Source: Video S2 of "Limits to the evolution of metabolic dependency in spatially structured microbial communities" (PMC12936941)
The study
The authors mix wildtype Escherichia coli (MG1655-derived, sfGFP) with a mutant that cannot make one amino acid (methionine, proline or tryptophan; mCherry), load them at about 9:1 into microfluidic chambers, and measure single-cell growth by time-lapse microscopy, with or without that amino acid in the medium.

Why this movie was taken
It is an example of the raw recordings, showing in phase contrast the same chamber that Video S1 shows in fluorescence and Video S3 after segmentation. Cells appear dark; the fluorescent labels that identify the strains are not visible in this channel. Chambers are 40 × 40 × 0.8 µm, open on one side to a main feeding channel and joined on the opposite side by narrow slits to a second one; M9 glucose medium flows continuously at 37°C. Which mutant, and whether amino acid was added, is not stated. 100× objective, one image every 5 min, printed clock 0 to 800 min. Scale bar 5 µm.

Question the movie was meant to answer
How do the cells in one chamber grow, divide, move and arrange themselves over time?

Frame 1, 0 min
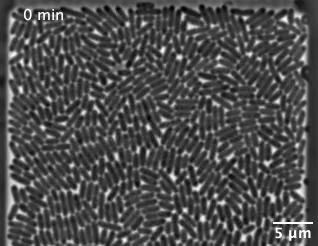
The chamber holds a living monolayer of *E. coli*, packed wall to wall, because a 0.8 µm ceiling leaves room for only one layer of rods. Each cell takes up glucose and salts, elongates along its side walls at nearly constant width, and divides across its middle. In a filled chamber, every new cell length must push neighbours aside, so growth drives movement and surplus cells leave through the open side into the flow.

Wildtype cells make all their amino acids; the mutant must import one, either from the medium or from what wildtype neighbours release. In other dense communities, uptake keeps such exchange within a few cell lengths, so a mutant's growth may depend on who sits beside it. Phase contrast cannot tell the strains apart, so this movie mainly reports growth, division and rearrangement.

At the start the population is already confluent. Most rods are about 2–3 µm long, as expected for moderate growth in minimal glucose, and I see no obvious filaments. Neighbours lie side by side in small rafts, probably built by growth and crowding, but the rafts point in different directions and leave small gaps where they meet. Cells continue past the cropped lower edge, probably toward the open side. One frame cannot show growth rate or flow.

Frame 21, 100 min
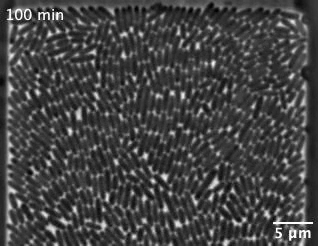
The colony has turned from a patchwork of rafts into a mostly aligned stream, probably because all growth must leave through one side. Cells deep in the chamber push those ahead of them, so movement should quicken toward the exit. A pale cell, possibly dead or lysed and apparently the same one throughout, supports this: it drifts roughly 17 µm away from the closed wall in 65 min and covers the last stretch fastest. If the whole colony moved like this cell, it would double in about 40 min. But cells beside the side walls advance several times more slowly than midstream. Averaged over the chamber's width, the outflow implies doubling nearer 65 min, so the tracer reports only the fastest lane.

By 35 min central rods already lie along the exit axis, and by 50–65 min leftover crosswise rafts have been carried outward. Cells beside the two side walls tilt inward toward the exit, as expected if wall drag shears the stream. The deep corners keep disordered patches, probably because cells move least there. The stream confirms the presumed exit direction, but strain differences remain unreadable.

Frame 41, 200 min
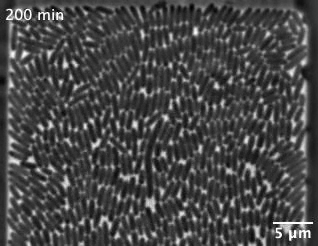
The stream keeps growing and emptying toward the exit, but one cell in mid-chamber has stopped completing division while it continues to elongate. A long rod there measures about 6–7 µm at 165 min, and what looks like the same cell is roughly 10 µm at 200 min and gently bent. Its growth machinery evidently still works, so division is more likely blocked than metabolism. DNA damage, through the SOS inhibitor SulA, is one known cause, but its strain and trigger are unreadable here.

The filament's rear end barely advances from 165 to 200 min, although the growth estimate predicts several micrometres of drift. It may be gripping the floor and ceiling; the cell-free gap at its exit-side tip fits neighbours sliding past it.

Elsewhere, rods near the closed wall now lie side by side in arched ranks, while the deep corners still harbour misaligned cells, and some crosswise groups beside the left one reach further into the stream.

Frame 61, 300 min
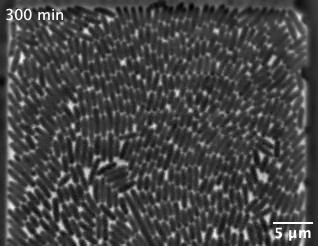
The division-blocked filament now acts as a slow obstacle in a colony that keeps growing past it. At the midstream pace, the stream should have carried it out of view in roughly 45 min. Yet its rear end, apparently the same cell, advances only about 5 µm in 85 min, then about 4 µm in the last 15, as if its grip were loosening. The gap beyond its exit-side tip has widened to more than 3 µm by 210 min and has closed by 235 min, which supports the idea that neighbours slide past. The cell keeps elongating, to about 12 µm by 240 min; its front then passes the cropped edge, so later growth cannot be measured.

Upstream, growth-driven flow has cleared most of the misaligned rods from the deep left corner, and by 265 min arched ranks span much of the chamber. By 285–300 min the filament has tilted, gaps have opened just upstream of it, and a raft there lies crosswise. Cells pushed from behind probably buckle against the obstacle, though lysis could also leave such gaps. A smaller disordered patch toward the right wall shows that the filament is not the only source of disorder.

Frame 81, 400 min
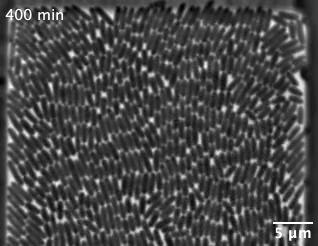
The colony heals its disorder by growing it out of the chamber. The filament is no longer recognisable by 315 min, so its grip probably failed. The crosswise raft behind it moves about 4–5 µm exitward in 15 min and has left view by 335 min. At its depth, that speed implies doubling in roughly 45–55 min, close to the earlier midstream pace, so growth is still feeding the stream.

By 335 min, arched ranks fill much of the space behind the former obstacle. This fits the idea that the filament made cells buckle, although lysis remains possible. Small crosswise groups and gaps still appear nearer the exit, but they pass through rather than persist.

New disorder arises at the right wall. Just exitward of a bump in that wall, about 8–10 µm deep, a narrow gap opens by 330–340 min and widens by 385 min; by 400 min crosswise rods extend from the deep corner about 10 µm along the wall. Slow flow or the uneven wall probably lets growing cells buckle and rotate there. I see no new long filament.

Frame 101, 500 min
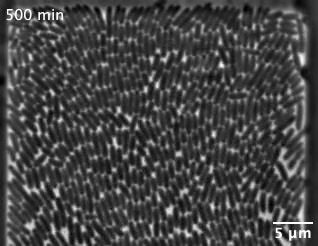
The colony stays confluent and keeps dividing, but its slow margins keep creating disorder. The deep left corner, mostly cleared by 265 min, shows crosswise rods beside a small gap by 435 min. The gap has largely closed by 500 min, yet misaligned cells remain. Corner clearance was therefore temporary, probably because growing cells buckle and rotate where little flow carries them away.

At the right wall, crosswise rods linger through 465 min; by 500 min cells there tilt more exitward, while another disordered gap lies nearer the exit. Gaps also recur beside the left wall from 450 to 485 min, then shrink. Pressure from growth should fall toward the open side, so cells there may pack loosely enough to separate.

One crosswise rod right of midstream, about 10 µm from the closed wall, advances 1–1.5 µm from 485 to 500 min. Its neighbours move about as far, versus nearly 2 µm midstream, so the rod rides in a lane slowed by the side wall rather than growing poorly. No new long filament is evident.

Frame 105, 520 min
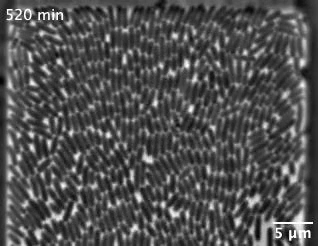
The colony still grows at about its earlier rate. Between 515 and 520 min, a midstream cell-free gap about 17 µm from the closed wall travels roughly 2 µm exitward. One 5-min step would imply doubling in 30–40 min, but flow is unsteady and midstream outruns the wall-dragged average, so this marks an upper bound on the pace. What appears to be the same crosswise rod right of midstream advances about 2 µm in 20 min, as far as the cells around it, so it is carried along in a slower lane, not held back.

Cells near the right wall partly refill the gap seen at 500 min, with most shrinkage after 505 min. Nearer the exit, a few rods lag well behind the expected flow beside a persistent opening, possibly gripping a surface.

In the deep left corner, wall-parallel rods are now separated from tilted neighbours by a narrow gap, so that margin remains disordered. Most cells still measure 2–3 µm, and I see no new filament.

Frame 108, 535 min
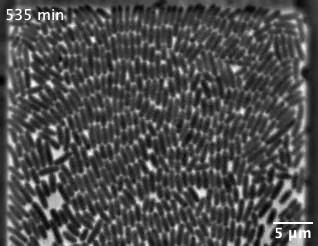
The growing stream keeps dividing, but it now tears open along the shear zone beside the left wall. About 20 µm from the closed end, a crosswise rod some 6 µm from that wall advances less than 1 µm in 15 min, like its neighbours at that distance. Cells 4 µm further in move nearly 3 µm, and those 8 µm further in more than 5 µm, so the rod sits where slow and fast lanes meet. A rod behind it moves about 2–3 µm, swings from steep to crosswise against it, and leaves a wedge-shaped gap. Just exitward, cells slide about 2 µm away between 530 and 535 min, opening a hole about 2 µm wide. The slow rod probably shelters this hole from the push behind, though lysis remains possible. Another lagging crosswise rod, deeper and toward the right, also keeps a gap on its exit side.

Near the right wall toward the exit, cells separate along a widening channel, as expected if pressure is low there.

A midstream gap advances only about 2 µm from 525 to 535 min, implying doubling in roughly 50–60 min, so flow is uneven from step to step and no growth change need be involved.

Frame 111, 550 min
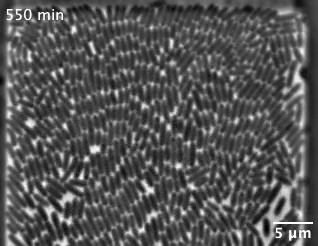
The colony partly frees the jam near the left wall, because growth behind it keeps pushing. The crosswise rod held back at 535 min moves about 0.5 µm by 540 min. A neighbour swings alongside, and the small crosswise cluster then advances about 1 µm per 5 min and tilts exitward. Upstream, a gap about 17 µm deep moves only 1 µm per 5 min. Two midstream gaps, at about 21 and 26 µm, cover roughly 2 µm from 545 to 550 min, implying doubling near 40 min, so the drag looks local.

Cells slide into the earlier hole and fill it by 545 min, but a new one opens on the cluster's exit side by 550 min. That recurrence favours mechanical shelter over lysis.

Near the right wall, isolated rods in the channel move only 1–1.5 µm in 15 min. Without contact they receive little push, and the floor and ceiling probably hold them. Deeper along that wall, cells separate around another widening gap.

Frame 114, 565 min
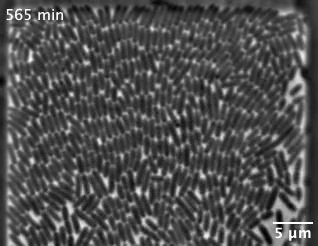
The stream keeps growing, but it loosens where cells drag or lose contact. A midstream gap that starts 18 µm from the closed wall travels roughly 4–6 µm before partly filling. Its shape changes, so the implied 40–50 min doubling is rough, but growth has not clearly slowed.

The crosswise cluster toward the left wall advances about 3 µm, nearly as far as its neighbours at that distance from the wall but well behind midstream cells, which cover more than 5 µm. Cells behind it swing toward the exit axis and spread apart, while a hole at its edge largely closes by 555 min and reopens by 560 min. That again suggests mechanical shelter within a sheared lane.

Near the right wall, about 16 µm deep, a dark rod about 6 µm long barely advances at its wall-side end and seems to lengthen slightly. It may be a new filament, or two cells end to end. Deeper along that wall, a short rod stands isolated in a widened gap by 560 min. Nearer the exit, cells separate further along the wall by 565 min, while isolated rods creep only 1–1.5 µm, as expected without neighbours pushing them.

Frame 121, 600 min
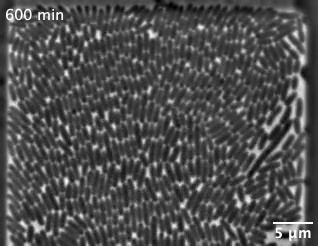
Near the right wall, a second cell now grows without completing division. The dark rod noted at 565 min lengthens from about 6 to 9 µm, implying a doubling near 60 min, about as fast as the colony's width-averaged outflow implies for ordinary cells. Its growth is therefore not impaired; only division is. With no clear constriction along it, a filament is now likelier than two cells end to end, though a tight chain remains possible. Its wall-side end hardly moves in 35 min, while cells beside it creep about 3 µm and those a few micrometres further from the wall cover about 6 µm, so wall drag explains much of the lag, perhaps with some grip on floor and ceiling. As it elongates exitward it steepens, and neighbours separate into channels along both flanks.

Elsewhere, growth restores order. The stalled crosswise cluster toward the left wall is swept out, and aligned ranks replace it by 590–600 min. Cells pushed from behind largely refill the exit-side channel along the right wall, while rods deeper in that corner separate. A tilted raft right of midstream appears to move from about 10 to 15 µm deep in 30 min, consistent with midstream doubling near 50 min.

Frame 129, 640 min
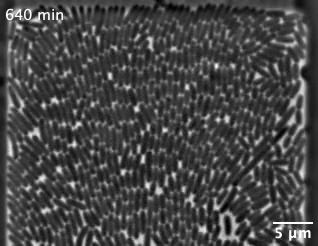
The filament near the right wall regains division, first near its two ends. It lengthens from roughly 9 to 11 µm by 625 min. By 630 min a break separates a 3 µm rod from its exit-side tip, and by 635 min a second break cuts off about 2.5 µm at its wall-side end, leaving a middle piece of 6–7 µm. The tip rod swings to a new angle, so it is a separate daughter. Division was therefore delayed here rather than lost. In other E. coli filaments, cells released from a SulA block divide at the old potential division sites [PMC5061873], which would suit daughters of near-normal length; whether SulA acted here is unknown.

The filament's wall-side end advances only about 1 µm in 40 min, but so do its neighbours beside the wall, so wall drag is enough and no special grip is needed. Cells pushed from behind close its inner flank and narrow the outer one. Beyond its tip, gaps close and reopen around isolated rods; one moves under 1 µm from 635 to 640 min, suggesting mechanical shelter.

Arched ranks span most of midstream, while in the deep right corner cells fan around a lasting gap.

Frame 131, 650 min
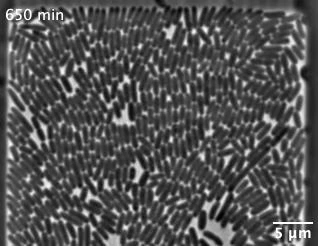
The packed stream suddenly lurches exitward, faster than growth alone explains. Midstream cells 8–16 µm deep advance about 3 µm in the five minutes to 650 min, versus roughly 0.5–1 µm in the five before, and micrometre-wide gaps open between them. Left of midstream and nearer the exit, ranks break and rods rotate; right of midstream, ranks 6–16 µm deep stay largely intact. By 645 min, cells more than 20 µm deep left of midstream had already moved almost 3 µm, so the release probably began toward the exit and spread inward, for example when a jam there gave way and cells left in a burst. A pressure pulse or a flexing ceiling remains possible, because the exit lies out of view. Osmotic shrinkage would open gaps everywhere without such displacement, so it fits less well, and widespread lysis lacks visible remnants.

The margins shift least: both deep corners keep their misaligned cells, and the filament's wall-side piece stays put like the cells around it at the wall. Beyond the filament's exit-side daughter, cells leave a clearing about 4 µm wide. A jump this large and local says little about growth.

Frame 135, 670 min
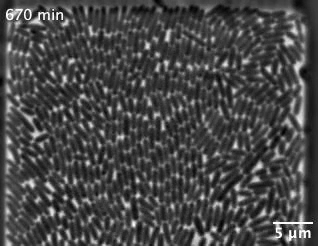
The colony spends its growth on closing the voids first, and only then does the stream run again. Midstream flow falls to about a third of its usual pace in the first five minutes, while most gaps shrink by 655 min and the ranks become dense by 660 min; it is back to normal by about 665 min. What looks like one dark rod, about 21 µm deep, barely moves at first, then advances about 1 µm per 5 min and finally about 2 µm. That last step fits a midstream doubling near 40–45 min. At that rate cells add about 8% area in 5 min, so growth could do the refilling, though a relaxing ceiling could help.

Pushed cells also fill most of the clearing beyond the filament. The filament goes on dividing: its long middle piece splits into two of about 4 µm by 655 min, and its wall-side piece splits by 660 min. By 670 min the pieces still lie in line, two short ones near the wall and two of 4–4.5 µm further out. The long cell thus resolves by repeated division while its daughters keep their places.

Toward the right, cells newly fan out about 10 µm deep, and rods at the closed wall turn along it, perhaps buckling as packing tightens.

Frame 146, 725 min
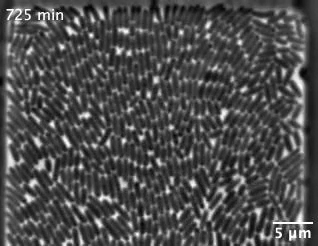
The right-side filament finishes dividing and dissolves into ordinary rods. Its two remaining long pieces still lie end to end at 680 min; the inner one splits by 685 min and the outer one by 690 min, leaving rods of about 2–2.5 µm, near normal length. Division had therefore only been postponed, and the daughters then mix with their neighbours. Rods beside them form a crosswise stack that advances only about 1 µm from 705 to 725 min, so wall drag still slows that margin.

Near the left wall, a crosswise rod about 16 µm deep moves about 0.7 µm in the first 10 min, as slowly as the cells around it, then about 1 µm per 5 min by 705 min as it is pushed toward faster lanes. Left of midstream, cells separate around micrometre-wide gaps at 690 min, rotate as they move exitward, and largely realign by 725 min.

Arched ranks also replace the fan right of midstream, leaving disorder mainly at the right wall and in both deep corners, where wall-parallel rods remain on the left. One tilted rod moves roughly 2 µm in 10 min, consistent with continued growth.

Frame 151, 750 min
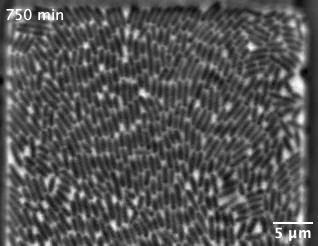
Growth keeps the packed stream moving and turns stray cells back into line. A dark, tilted rod left of midstream travels from about 16 to 21 µm deep by 745 min, at 1–1.5 µm per 5 min, implying doubling near 50 min in that lane. As it advances it rotates onto the exit axis, probably through contact with moving neighbours. Cells close many larger midstream gaps by 735–740 min and form broad arched ranks, although softer focus may exaggerate the tighter packing.

About 4 µm from the left wall, a gap at 20 µm depth advances only about 1.4 µm in 15 min, versus roughly 4 µm expected at the midstream pace, which supports wall drag. Cells then fill it, leaving a short rod loosely surrounded at 745–750 min.

Along the right wall, crosswise stacks persist, a gap beside the wall widens, and rods deeper in turn more crosswise. In the left corner, wall-parallel rods also remain. I see no new filament.

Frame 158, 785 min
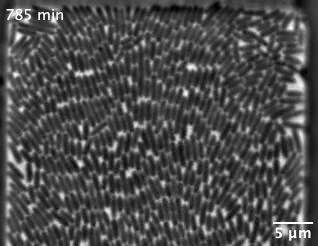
The colony still grows nearly as fast as in its first hours, and two midstream tracers agree on the pace there. A crosswise rod moves from about 18 to 27 µm deep between 750 and 775 min, and its steps lengthen from roughly 1.7 to 2.3 µm per 5 min, as expected when every cell behind it adds push. A gap between ranks, moving from about 7 to 8 µm deep, gives a similar answer: doubling near 40 min. Midstream outruns the average, however: over the whole width, the outflow implies doubling nearer 75 min, about a tenth slower than early on.

The rod stays crosswise while its neighbours remain aligned, so contact does not always turn strays. Right of midstream, a crosswise stack advances only about 2–3 µm from 750 to 770 min, then is gone from view by 780 min.

The margins lose order. In the deep right corner, cells spread into a star-like patch with widening gaps, probably by buckling where flow is slow. Gaps persist beside both side walls, and the left corner's wall-parallel rods also separate from their neighbours. I see no clear new filament.

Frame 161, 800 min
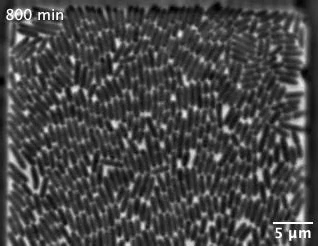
The colony ends the recording confluent, still growing and dividing at close to its earlier pace. A slanted rod left of midstream moves from about 15 to 19.5 µm deep in 15 min, its steps lengthening from roughly 1 to nearly 2 µm per 5 min, which implies doubling near 40 min in the fastest lane. A rod-sized gap right of midstream gives nearer 55 min, so flow remains uneven. That rod turns crosswise as it travels, and several deep midstream ranks break into tilted rafts: pushing by neighbours can disorder cells as well as align them.

The deep right corner partly recovers. Its star-like patch is compact by 790 min, then settles into small blocks of parallel rods meeting at angles. The widening gaps I described at 785 min were therefore transient; reorientation plus growth probably closed them.

Near the left wall, a rod beside a persistent gap advances under 0.5 µm in 15 min. Cells around it also move well under 1 µm, so wall drag is enough to explain it. I see no new filament, and which strain benefits remains unreadable here.

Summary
Growth drives this *E. coli* monolayer. Each rod elongates and divides, and because the 0.8 µm ceiling prevents stacking, new length pushes neighbours toward the open side. The chamber is already full at 0 min, as a patchwork of differently oriented rafts. By 100 min cells mostly align with the exit axis, and by 265–400 min they form arched ranks. Movement quickens toward the exit, as expected when every cell behind adds push, and midstream runs several times faster than the lanes beside the side walls.

Disorder keeps returning. A filament lags in mid-chamber from about 165 to 300 min, and cells behind it lose alignment; their ranks return by 335 min. A second, near the right wall, elongates from about 565 min to 11 µm, then divides, first near both ends (630–635 min) and then along its length until only ordinary rods remain (690 min). Around 650 min the midstream lurches about 3 µm exitward and its ranks loosen, then repack by 660 min. Corners and side walls stay disordered, probably because flow is slow there. At 800 min the colony remains confluent, growing at close to its earlier pace.

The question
The movie answers this partly. It clearly shows arrangement and movement: compare the rafts at 0 min with the ranks at 400 min, the gaps and filament near the right wall at 565 min, the row of filament pieces at 670 min, and the mixture of ranks and disordered corners at 800 min. Growth and division are less direct. Midstream movement implies doubling in about 40–55 min, but averaged over the width, walls included, the outflow implies about 65–75 min, which is the better estimate for the whole colony; it falls by about a tenth late on. Few individual divisions could be followed. Strain cannot be read in phase contrast. Video S1, of the same chamber, shows mutants as a small minority: a few stay in the deep left corner from start to end, while those elsewhere are mostly carried out. Amino acid dependence would need growth rates for each strain. The exit-side end is cropped.

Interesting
1. Two cells grew to at least 11–12 µm with division delayed while they kept growing, and the second recovered by dividing into rods of near-normal length. In Video S1 both carry the wildtype label, so starvation of the mutant for its amino acid does not explain them; transient DNA damage could. I am fairly sure of the filaments and the recovery, and unsure of the cause. SOS (*sulA*) and FtsZ reporters would test it.

2. The first filament hardly moved while neighbours on both sides passed it by about 10 µm in 35 min. The lag is clear; grip on floor or ceiling is a guess. Most other slow rods move with the wall-dragged cells around them. A wide cell might wedge, so chamber height and coating could be varied while cell width is measured. The slow left corner keeps mutant cells throughout Video S1, so it probably retains lineages and prolongs contact between strains; long-term tracking could test this.

3. The ranks loosened within 5 min, by 650 min, then repacked. Cells nearer the exit left of midstream sped up one frame earlier, which favours a jam giving way near the exit over a change everywhere at once, but a flexing ceiling is not excluded. Uncropped, faster imaging with pressure recording and cell counts would separate these.

